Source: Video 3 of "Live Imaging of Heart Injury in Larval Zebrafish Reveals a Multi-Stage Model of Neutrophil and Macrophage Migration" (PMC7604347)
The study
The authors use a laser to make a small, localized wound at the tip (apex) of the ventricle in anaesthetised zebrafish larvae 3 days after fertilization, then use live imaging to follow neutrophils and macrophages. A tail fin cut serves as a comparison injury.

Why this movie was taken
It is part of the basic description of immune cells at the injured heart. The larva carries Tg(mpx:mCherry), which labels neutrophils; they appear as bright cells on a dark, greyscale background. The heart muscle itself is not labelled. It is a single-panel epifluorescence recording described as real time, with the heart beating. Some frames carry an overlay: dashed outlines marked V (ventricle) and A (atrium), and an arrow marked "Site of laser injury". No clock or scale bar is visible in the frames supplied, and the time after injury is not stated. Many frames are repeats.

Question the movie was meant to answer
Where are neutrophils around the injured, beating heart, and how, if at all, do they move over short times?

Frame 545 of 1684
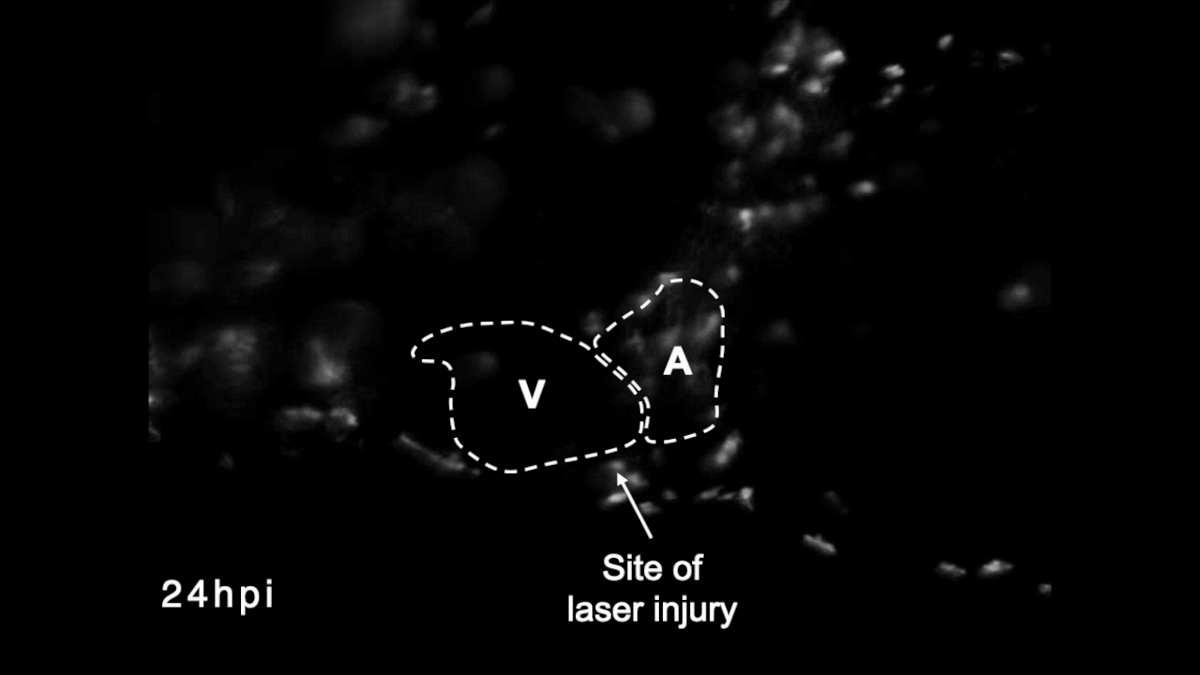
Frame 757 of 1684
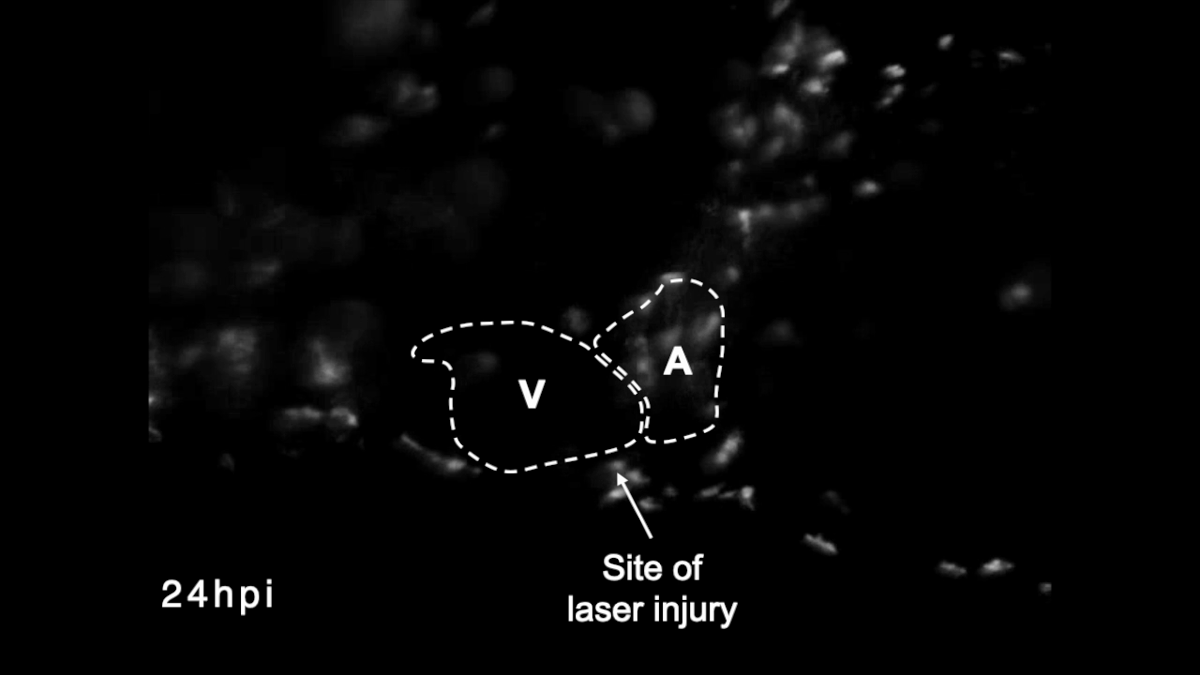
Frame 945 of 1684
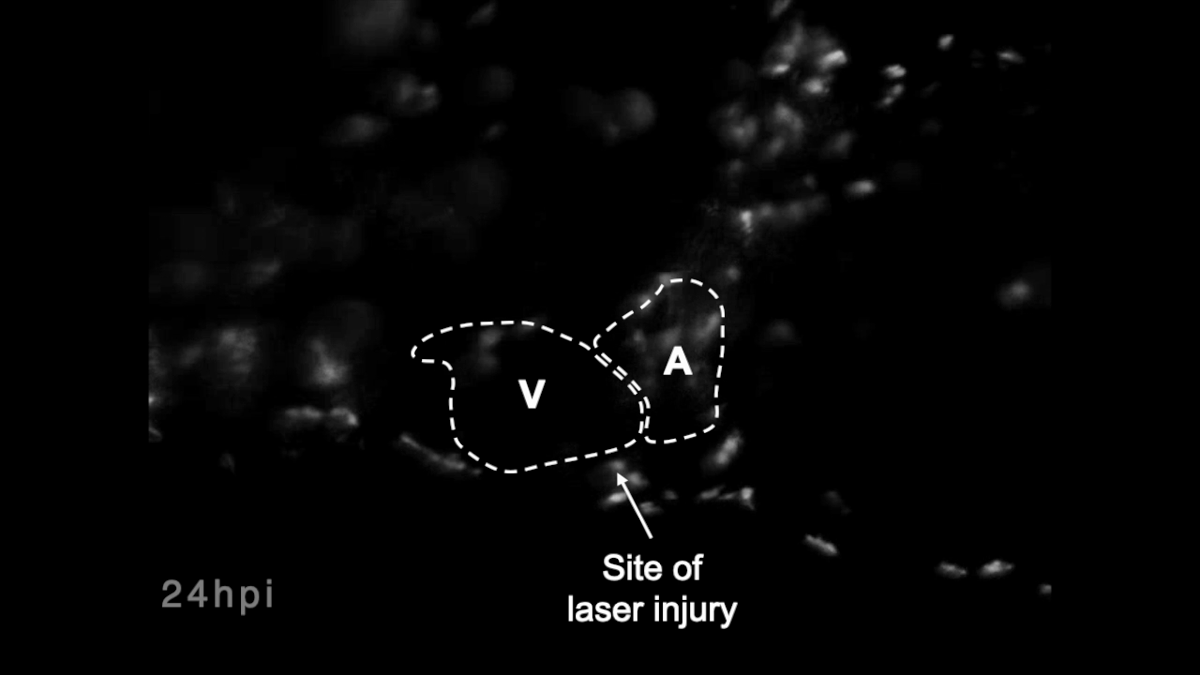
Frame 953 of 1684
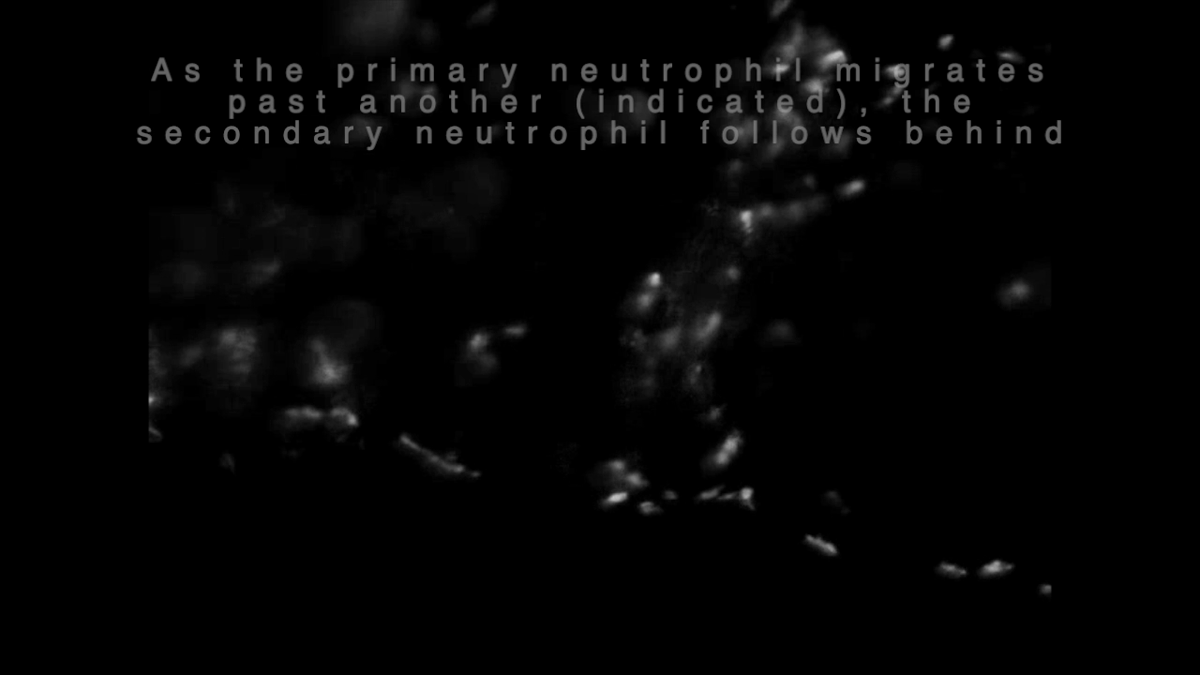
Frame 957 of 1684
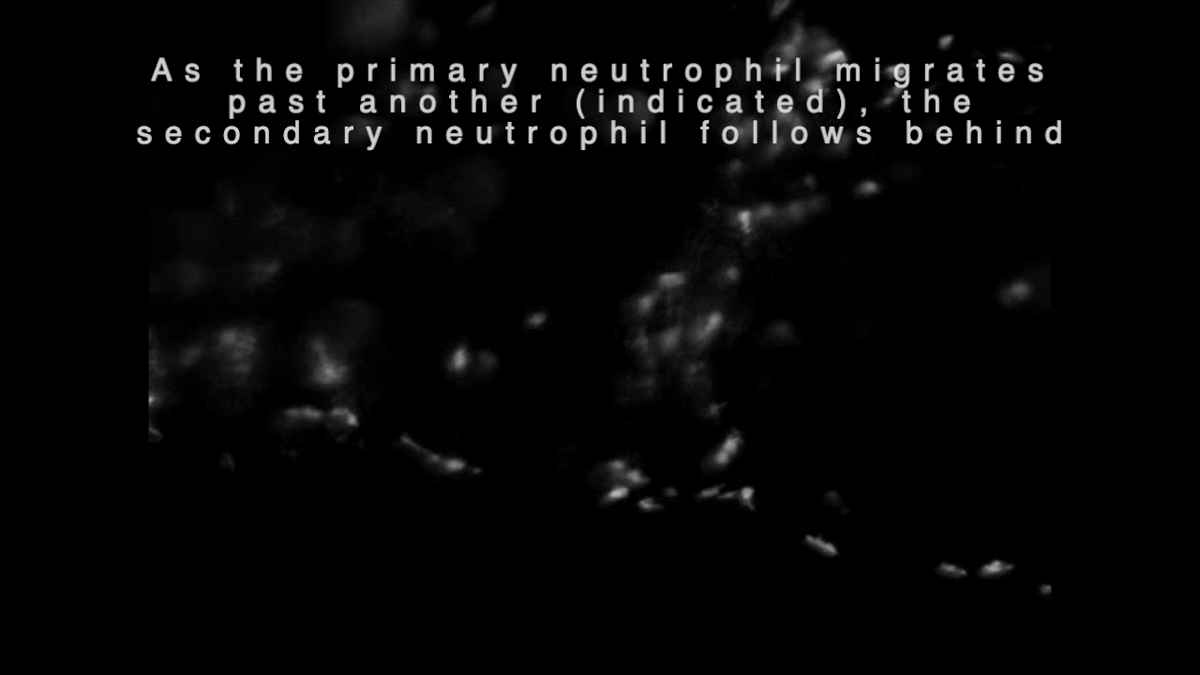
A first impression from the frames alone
A slowly creeping neutrophil leaves abruptly when a second one reaches it. Frames: the first arrival slows at the junction and creeps only about two cell widths over roughly twenty beats. The newcomer is just behind it at 865, the two look like one elongated body at 913, and by 945-953 both are well over the dorsal ventricle. The front cell has jumped about four cell widths in two to three beats, more than the roughly one-cell-width swing seen there at 953-965. Inference: the cell was weakly held and then freed by a bump, tugged, or signalled to let go. A pair may also project further into fast flow than one cell. This is one encounter, so coincidence remains possible.

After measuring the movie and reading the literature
Drifting heart neutrophils meet; bump-triggered release unproven
Two immune cells drifting around a beating fish heart meet and one moves off quickly, but this is a single encounter, the two cells cannot be told apart while they overlap, and the one left behind later also speeds up with no cell near it.

The claim that contact frees a slow neutrophil rests on one encounter between two cells, in one larva and one movie. The tests it needs could not be run: departure rates with and without contact, an untouched cell crossing the same stretch, and separation in depth.

What is seen: at 24 hours after a laser wound, neutrophils travel in steps around the outside of the beating heart. One slows just past the junction of atrium and ventricle to about 2 px per beat, a tenth of its diameter. A second comes up the same groove at about 9 px per beat. They touch at frames 853-865, overlap for about four beats, and from 931 one is clearly ahead. No edit explains this. At matched beat phase the front cell moves 40-63 px in its fastest beat, 1.7-2.6 cell widths; the larger jump first reported mixed beat phases.

Which cell moved ahead is not settled. They cannot be separated during overlap. The best-matched frames show the cell left behind resembling the original slow cell, but other frames are mixed. The movie's own caption says one neutrophil migrates past the other, which follows. I put overtaking at about 65%; then the slow cell did not jump at this moment.

The cell left behind later speeds up from about 9 to 18 px per beat in expanded phase, with its neighbour three to four cell widths away. So one of two speed-ups had no neighbour at the time. It is not a clean control, because that cell had been touched earlier, its steps are uneven, and its largest step is smaller than the leader's.

A third cell passes the junction alone at about 6 px per beat. It shows that drift there needs no contact. It also counts against my simplest account: three cells pass at about 2-3, 6 and 9 px per beat, so position alone does not set speed. Depth or adhesion must differ too. The movie ends before this cell reaches the critical stretch.

Beat-driven transport remains the simplest explanation, at about 70%. The paper states that neutrophils are propelled by each contraction, and proepicardial cells are known to be carried by heartbeat-driven pericardial flow, though flow was not imaged here. Video 2 has no travelling cells, so repetition was not testable. Figures 1, 2, 6 and 8 do not show the encounter. The event is already captioned in the source movie. Release by contact is unsupported rather than disproved.

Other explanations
(a) Contact frees a weakly held front cell. For: acceleration follows first contact (853-868) within a few beats; the third cell shows that position alone does not set speed. Against: identity is lost in overlap, caption and best shape matches favour overtaking, and the cell left behind speeds up later with no neighbour near. n = 1. About 10%.
(b) Hydrodynamic effect of the pair, or a larger body reaching faster flow. For: the pair moves 4-8 px per beat against about 2 for the creeper alone. Against: no faster than the newcomer alone (about 9) until the final beat. About 12%.
(c) Signalling makes the second cell follow. For: the caption says it follows behind. Against: cell-width steps locked to the heartbeat are not crawling, which the paper measures at 4.3 um/min. About 3%.
(d) Movie edit. Excluded at the jump.
(e) The cells cross at different depths without touching. For: widefield projection; path heights differ by about 10-15 px before overlap. A form of the best explanation; cannot be separated from true contact.

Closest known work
Nearest: the source, PMC7604347 (opened): same encounter, captioned as overtaking with following, and beat-driven propulsion stated. Left as new: only the per-beat measurements and the later speed-up of the trailing cell, which are details.
PMC4048602 (opened): tcf21+ proepicardial cells and aggregates move in the zebrafish pericardial space at 74-120 hpf. Same space, different cells, no encounter in the passages read; it disputes that fluid flow is needed for epicardium formation.
PMC6633599 (opened): heartbeat generates pericardial flow that washes proepicardial cells away. Same proposed transport, different cells.
PMC7754311 (abstract only): proepicardial cells 'advected around the beating heart'.
PMC3281875 (abstract only): local shear around adherent cells affects cell-cell interaction, in vitro.
Searches for collision-triggered neutrophil release and immune cells afloat in the pericardium gave no match; they cover titles and abstracts only.

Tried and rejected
Splice at the jump: rejected. Identity by brightness: rejected, as brightness changes with location. Identity by integrated intensity: not resolved at overlap, and the overlay hides part of the dorsal edge. Identity by shape: leans to overtaking, mixed. Position alone as the cause of speed: not upheld, three cells at three speeds near the junction. Lone-cell control: third cell does not reach the critical stretch before the movie ends. Repeat in Video 2: no travelling cells. Corrected from my first version: the trailing cell's contracted-phase steps are 5, 7, 5, 1, then 17, 12, 8 px, so 'abrupt' is softened to 'speeds up'. Every third file frame was available; no scale bar or frame rate, so units are pixels and beats. A check ran out of memory; a check's crop missed the junction.

